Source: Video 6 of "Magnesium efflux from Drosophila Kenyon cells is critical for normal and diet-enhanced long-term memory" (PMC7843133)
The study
The authors ask how dietary magnesium and the CNNM-type magnesium transporter gene unextended (uex) relate to olfactory memory in adult flies, and use genetically encoded sensors to follow magnesium inside mushroom body Kenyon cells.

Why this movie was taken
It is part of testing the sensor MagIC in the fly brain. A brain from a c739/+; UAS-MagIC/+ fly (wild-type for uex; sensor in αβ Kenyon cells) was removed, placed in saline containing magnesium and calcium, and, according to the methods for these sensor tests, permeabilised with digitonin. The chelator EDTA (10 mM) was added to the dish during recording; the methods give about 60 s of baseline first. Left: Venus (green), the magnesium-sensitive part of MagIC, designed to be brighter when magnesium is higher. Right: mCherry (red), the sensor's reference fluorophore, same brain. Each panel shows the αβ Kenyon cell region of both hemispheres. Single-plane confocal, 20× objective, acquired at one image per 2 s; no clock or scale bar is visible, and playback repeats images.

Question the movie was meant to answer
How, if at all, does the fluorescence of each channel behave over time when EDTA is applied?

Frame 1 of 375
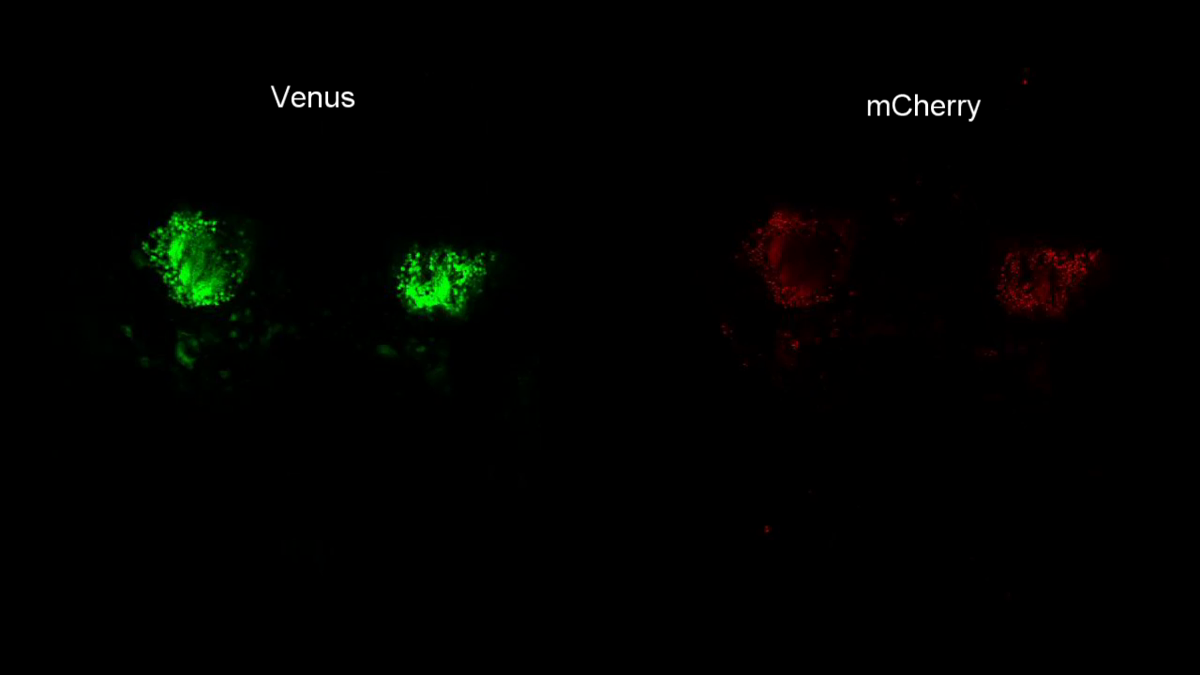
The αβ Kenyon cells, intrinsic neurons of the mushroom body that support olfactory memory, are expressing MagIC in both hemispheres. Their somata normally surround the calyx, where their dendrites receive olfactory input, and their axons leave through the peduncle to the lobes. Here small bright bodies, probably somata, surround smoother, streaked signal that is probably calyx neuropil or bundled neurites; the two sides differ, likely because one optical plane cuts them at different depths.

In living Kenyon cells, cytosolic free magnesium is set by transport, buffering and binding to ATP. Digitonin should bypass much of that control by making the plasma membrane leaky, so the dish can dictate the ion level around the sensor. EDTA will then test whether Venus follows magnesium down while mCherry, in the same molecule, reports sensor amount, focus and position. EDTA also binds calcium and can release protons, so a Venus fall alone would not prove magnesium specificity.

This is presumably baseline, before chelator: Venus is strong in both clusters, consistent with magnesium-bound sensor, whereas mCherry is weaker and more granular. That difference cannot be read as a magnesium concentration, because the channels have different brightness and detection settings; each must be compared with its own starting level.

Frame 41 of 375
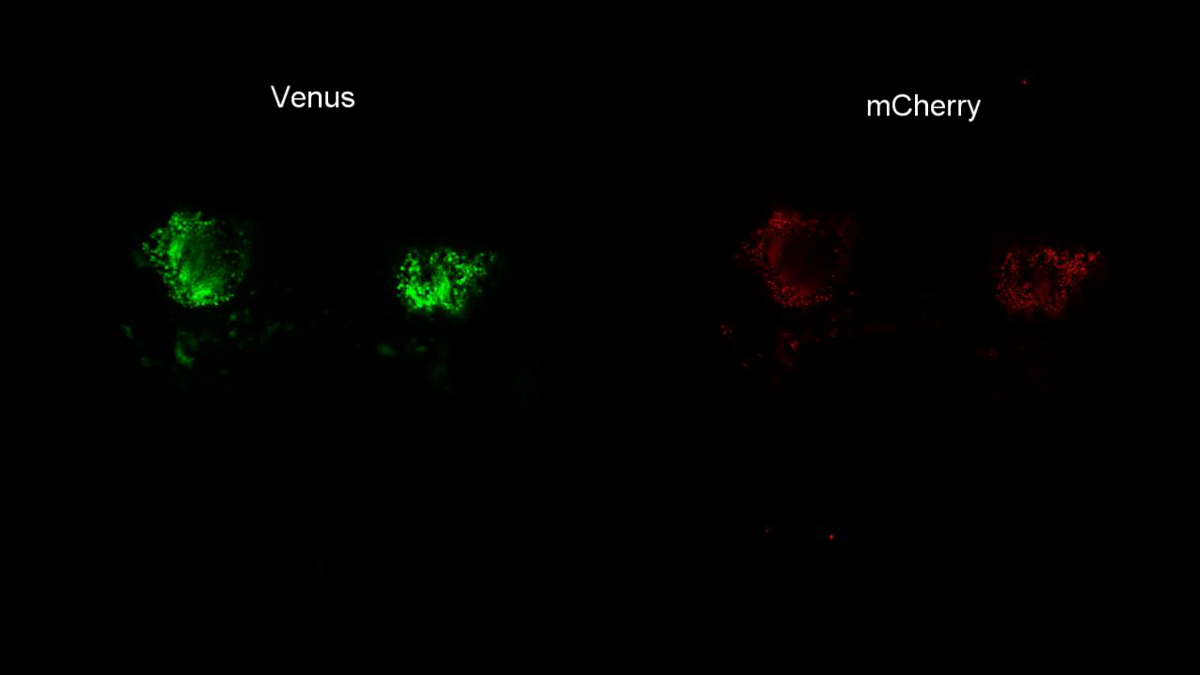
The αβ Kenyon cells are losing Venus signal after the chelator arrives, as expected if magnesium is leaving the sensor. Venus holds steady through the few baseline images, begins to dim in both hemispheres two or three distinct images after the EDTA label appears, and is already down by about a quarter. The smoother, streaked neurite or neuropil signal has lost over a third, while probable somata have lost only 13 to 18%, including dimmer somata well below display saturation, so saturation alone does not explain their lag.

Probably EDTA captures free magnesium in the saline, and magnesium then drains out through digitonin-permeabilised membranes. The gradual onset suggests that mixing, diffusion into the tissue and release from ATP and other buffers set the pace, rather than sensor unbinding. Thin neurites, with more surface for their volume, might drain sooner than somata.

mCherry also starts to slip, by 7 to 9% overall, mostly in the neuropil; its soma granules barely change. Because its loss is smallest in the somata and follows where Venus falls most, part of it is probably Venus light reaching the mCherry channel, by spectral spill or energy transfer within the tandem sensor. The much larger Venus fall still makes sensor loss, movement or defocus poor explanations, and the flat, though short, baseline argues against simple bleaching. Acidification remains possible, because mCherry resists acid quenching better than many fluorescent proteins, and calcium removal is not excluded either.

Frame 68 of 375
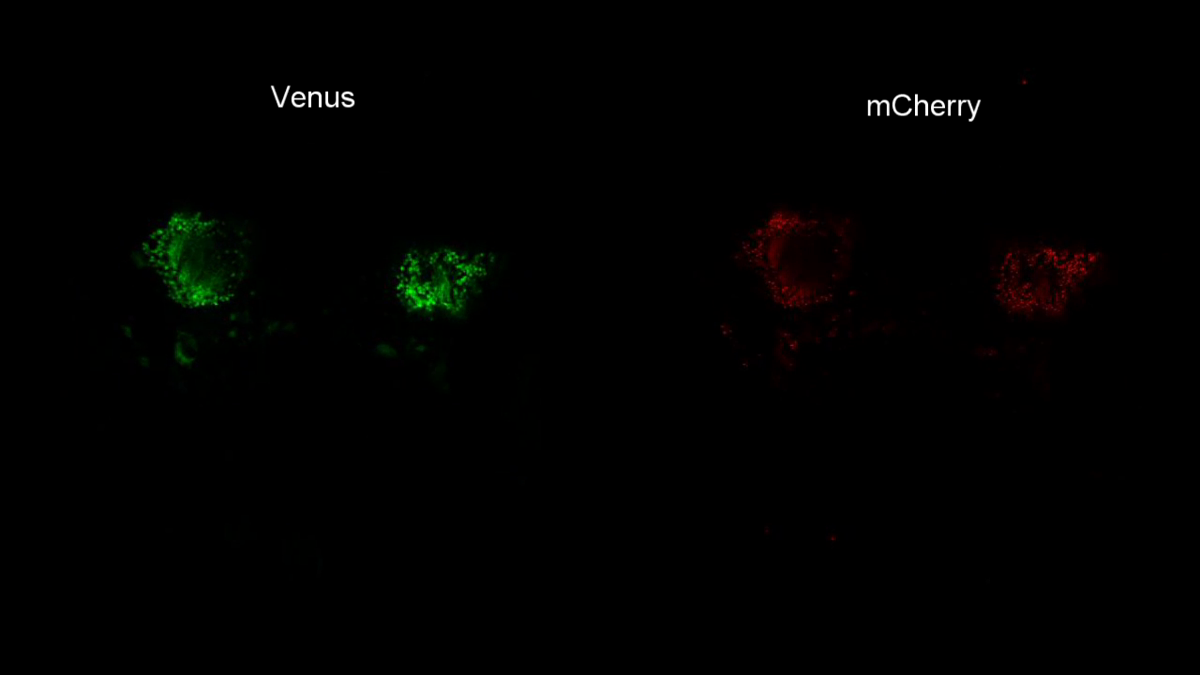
The αβ Kenyon cells keep losing Venus signal at their steepest pace so far, and the loss now clearly reaches the probable somata as well as the neurites and calyx neuropil. Venus stands at about half its starting level: the streaked interior of the larger profile is down to a little over a third, and the somata to about two thirds. Somata that were never near saturation lag the neuropil as well, so the delay is not just a display ceiling; slower drainage of the thicker cell bodies or more tightly held magnesium could produce it.

The decline is smooth, without a sudden step or recovery, as expected if EDTA keeps magnesium low outside while the permeabilised cells drain and their buffers give up bound ion. The smaller profile trails the larger by a few frames even relative to its own start. That may reflect slower access of EDTA, or simply that its optical section holds more somata and less neuropil.

mCherry is down by 16 to 18% overall, chiefly in the neuropil, whereas its soma granules have lost less than a tenth. Most sensor therefore seems to remain in place and roughly in focus, and the Venus-to-mCherry ratio has fallen to about 0.6 of its start. The remaining Venus probably combines magnesium still bound with the sensor's magnesium-free glow. Acidification and calcium removal remain untested.

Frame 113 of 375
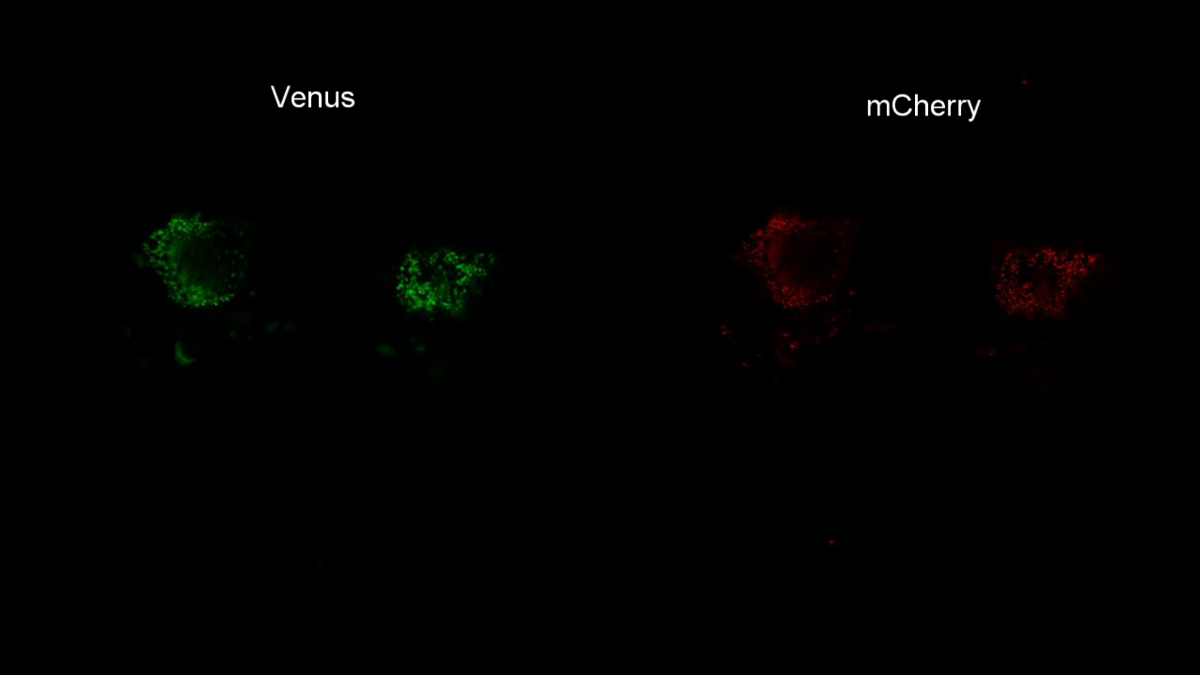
The αβ Kenyon cells are still losing Venus signal, but more gradually, as if the magnesium pool within reach of EDTA is running down. Venus is now about a third of its start; somata in both hemispheres dim to a little under half, and the streaked calyx neuropil or neurites of the larger profile to about a fifth. The later part of the interval brings smaller losses than the earlier part, fitting a shrinking gradient and slow release from ATP, proteins or membrane-bound compartments. No plateau is clear yet, so much of the sensor may still be responding.

With the interior so dim, Venus is now mostly a rim of somata, closer to the pattern mCherry has shown throughout. The remaining Venus may therefore increasingly reflect where the sensor is, with a magnesium-free glow.

mCherry loses another 10 to 14%, leaving about three quarters of its start, so it is not a perfectly steady reference; bleaching, slow sensor escape and spill from Venus may all contribute. The ratio still falls, to about 0.4 to 0.5 of its start. The small bodies beside the larger cluster show the separation best: their Venus has dropped to about a quarter while their mCherry has not changed. Neither defocus nor sensor loss would readily do that. Acidification and calcium removal remain open.

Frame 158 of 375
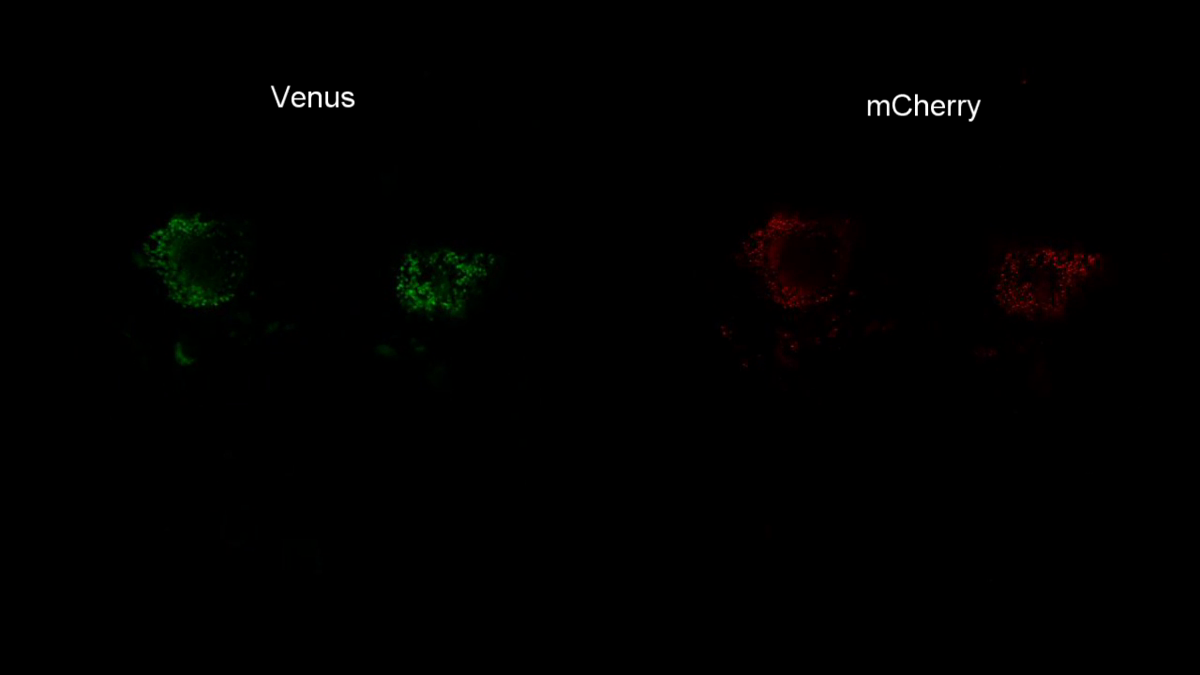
The αβ Kenyon cells go on losing Venus signal at a slackening rate, suggesting that most of the magnesium EDTA can quickly reach has already left the sensor. Each hemisphere gives up about another fifth of its remaining Venus, spread smoothly across the interval, leaving roughly a quarter of the starting signal. The decline flattens but does not stop, so no floor is established.

The somata remain visible, at over a third of their start, while the neuropil of the larger profile keeps only about a seventh. What remains probably includes Venus's magnesium-free glow plus ion still held by slow buffers or enclosed compartments. It need not mean that much free magnesium remains.

mCherry keeps its soma pattern but drops a further 8 to 9%, to about two thirds of its start. The Venus-to-mCherry ratio still edges down, so not all of the Venus loss is shared with the reference. For this slow tail, bleaching and slow sensor escape become more serious alternatives than for the earlier fall, because a short stable baseline could miss them. Acidification and calcium removal are still unresolved.

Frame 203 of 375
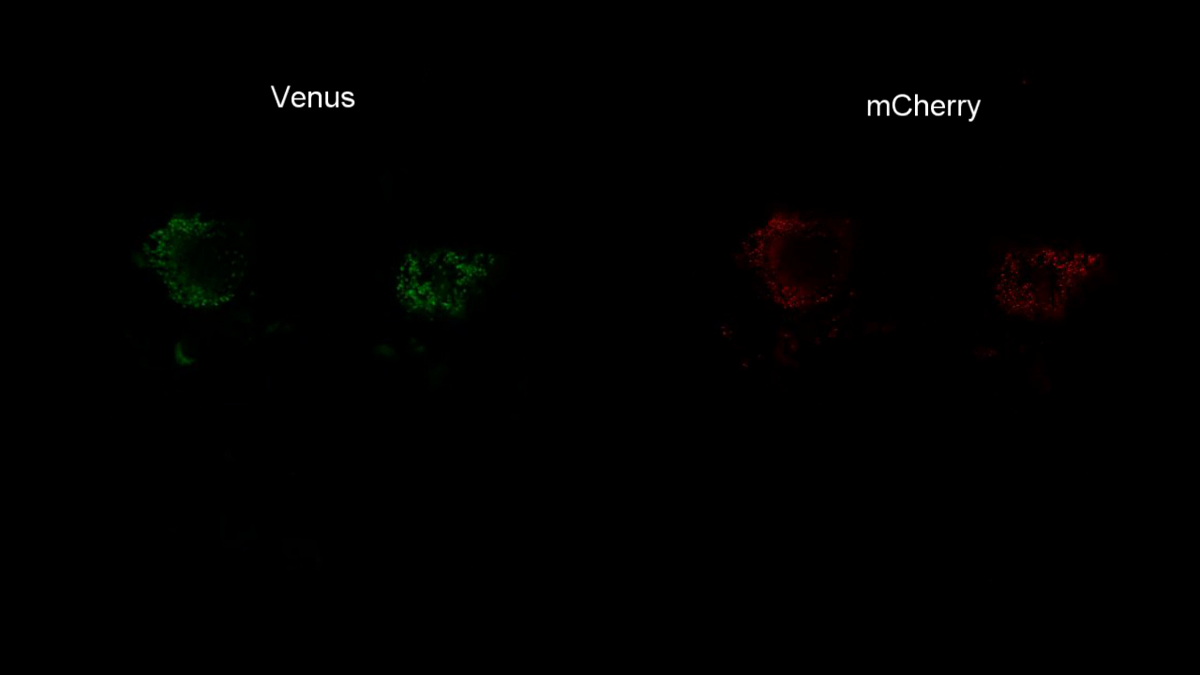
The αβ Kenyon cells lose nearly another fifth of their remaining Venus, in both hemispheres and without recovery. In absolute terms this is small, 4 to 5% of the starting signal, so EDTA has probably already stripped most of the magnesium it can readily reach. The permeabilised cells evidently cannot restore sensor-bound magnesium while chelator remains in the dish. The calyx neuropil or neurites fade in step with the somata, and no flat floor is established.

mCherry keeps its soma pattern and slips another 6 to 7%. The scattered small bodies beside the larger cluster, whose mCherry had held steady until now, begin to dim too. Since Venus is almost gone from those bodies, spill from Venus is unlikely to explain this; slight bleaching, focal drift or slow sensor escape through digitonin-made pores could, and any of these would also lower Venus. Digitonin is known to let cytosolic proteins out of cultured cells (PMC12418099).

The Venus-to-mCherry ratio still falls by about an eighth, so some Venus-selective loss continues, but it is weaker evidence for magnesium leaving than the large early fall, when Venus dropped several times faster than mCherry. The somata still glow, consistent with sensor that remains in place and fluoresces weakly without magnesium.

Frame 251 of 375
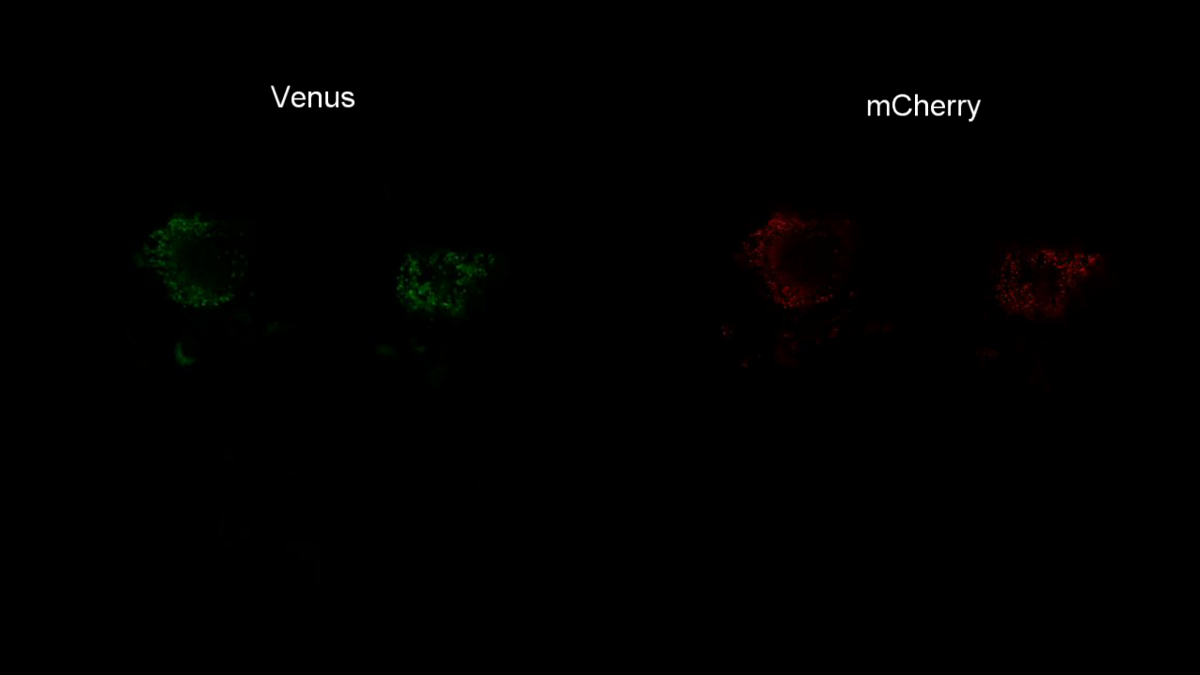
The αβ Kenyon cells are in a slow tail of their response to EDTA: the somata and the faint neuropil lose Venus in both hemispheres, with no step or rebound. The drop is only 3 to 5% of the starting signal, yet it is again nearly a fifth of what was left, so the sensor has not reached a floor. Little readily exchangeable magnesium probably remains, and permeabilised cells, likely short of ATP and unable to hold ion gradients, show no sign of refilling it.

mCherry falls by 7 to 10% over the same interval, while individual somata keep their places in both channels. A large focal shift or cell loss is therefore unlikely, but bleaching or slow escape of sensor through digitonin pores could explain part of the shared decline. The Venus-to-mCherry ratio still declines by about a tenth, so Venus continues to lose somewhat more than its reference. That excess could be the last, slowly released magnesium or faster bleaching of Venus; this tail cannot separate them, and the case still rests on the earlier, much more Venus-selective fall.

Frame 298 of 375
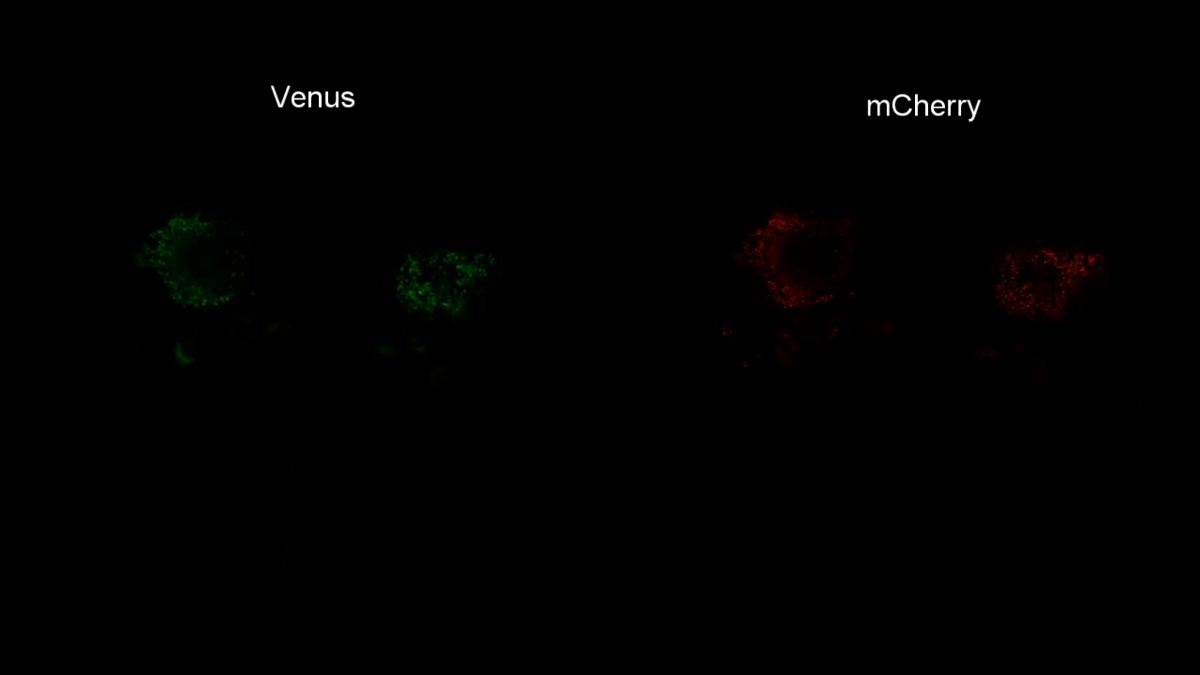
The αβ Kenyon cells continue the same slow tail: Venus slips by about 3% of its starting level in both hemispheres, roughly a sixth of what remained, with no rebound and no flat floor. The calyx neuropil or neurites are down to less than a tenth of their start and the somata to about a fifth. Individual somata keep their places, so the permeabilised tissue still holds much of its sensor.

mCherry declines less than before, by 3 to 6%, so the ratio falls by about another tenth. The Venus excess could come from magnesium released slowly by tight buffers or enclosed compartments, or from Venus bleaching faster than mCherry. The remaining soma signal is probably mostly magnesium-free Venus, although a signal that is still falling cannot be taken as that baseline.

The lack of recovery fits excess chelator still in the dish and cells unable to rebuild their ion gradients. It does not show that the sensor can respond again; restoring magnesium would test that, and would help separate chelation from irreversible sensor loss.

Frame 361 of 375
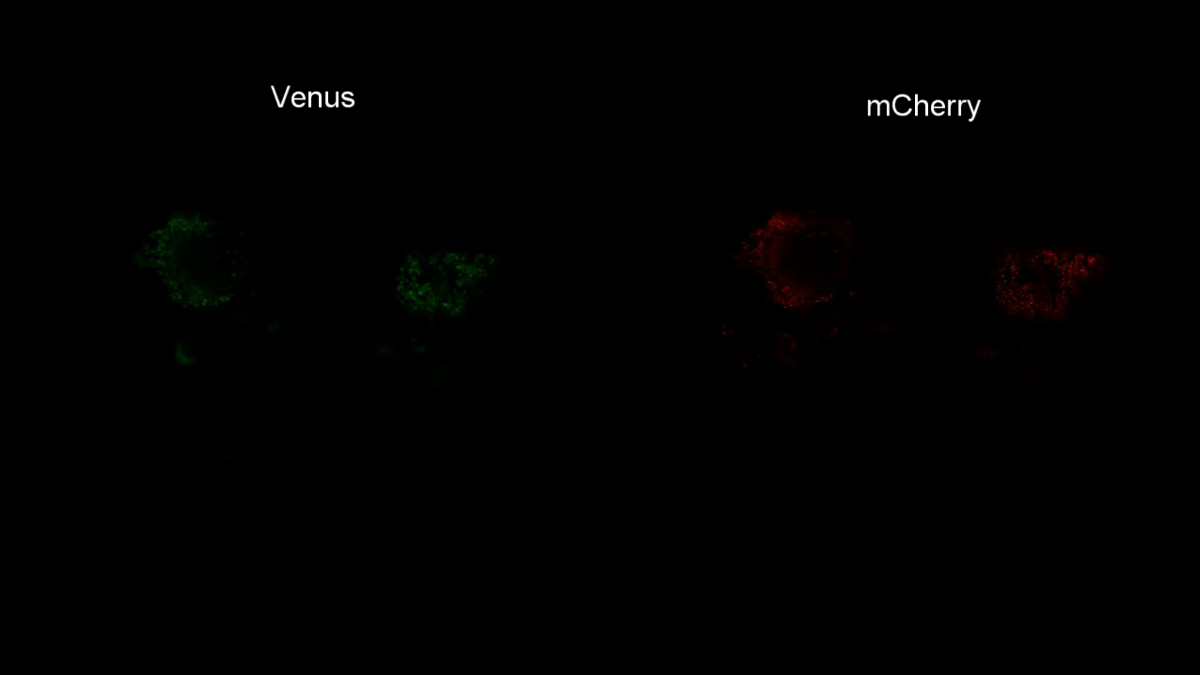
The αβ Kenyon cells end the recording with their sensor probably drained of most of the magnesium EDTA can reach. Venus slips by another 2 to 3% of its starting level in both hemispheres, without rebound, to a total of 10 to 13%; the neuropil of the larger profile keeps about 6% and the somata about 17%. mCherry falls by 9 to 10% in this interval, close to half of its start, so much of this last Venus loss is shared, as bleaching, sensor escape or slight focal drift would make it. The ratio still drops by a little under a tenth, so the signal ends without a proven floor.

Individual somata keep their places in both channels, so the permeabilised cells still hold sensor. Across the whole movie, Venus falls about eightfold to tenfold after EDTA, fast at first and then along a slowing tail, while mCherry halves and the ratio ends near a fifth to a quarter of its start. About a fifth of the mCherry signal seems to follow Venus and the rest declines slowly. This selective fall is how MagIC should behave if chelation pulls magnesium off its Venus part, but acidification and calcium removal could also contribute, and reversibility is untested here.

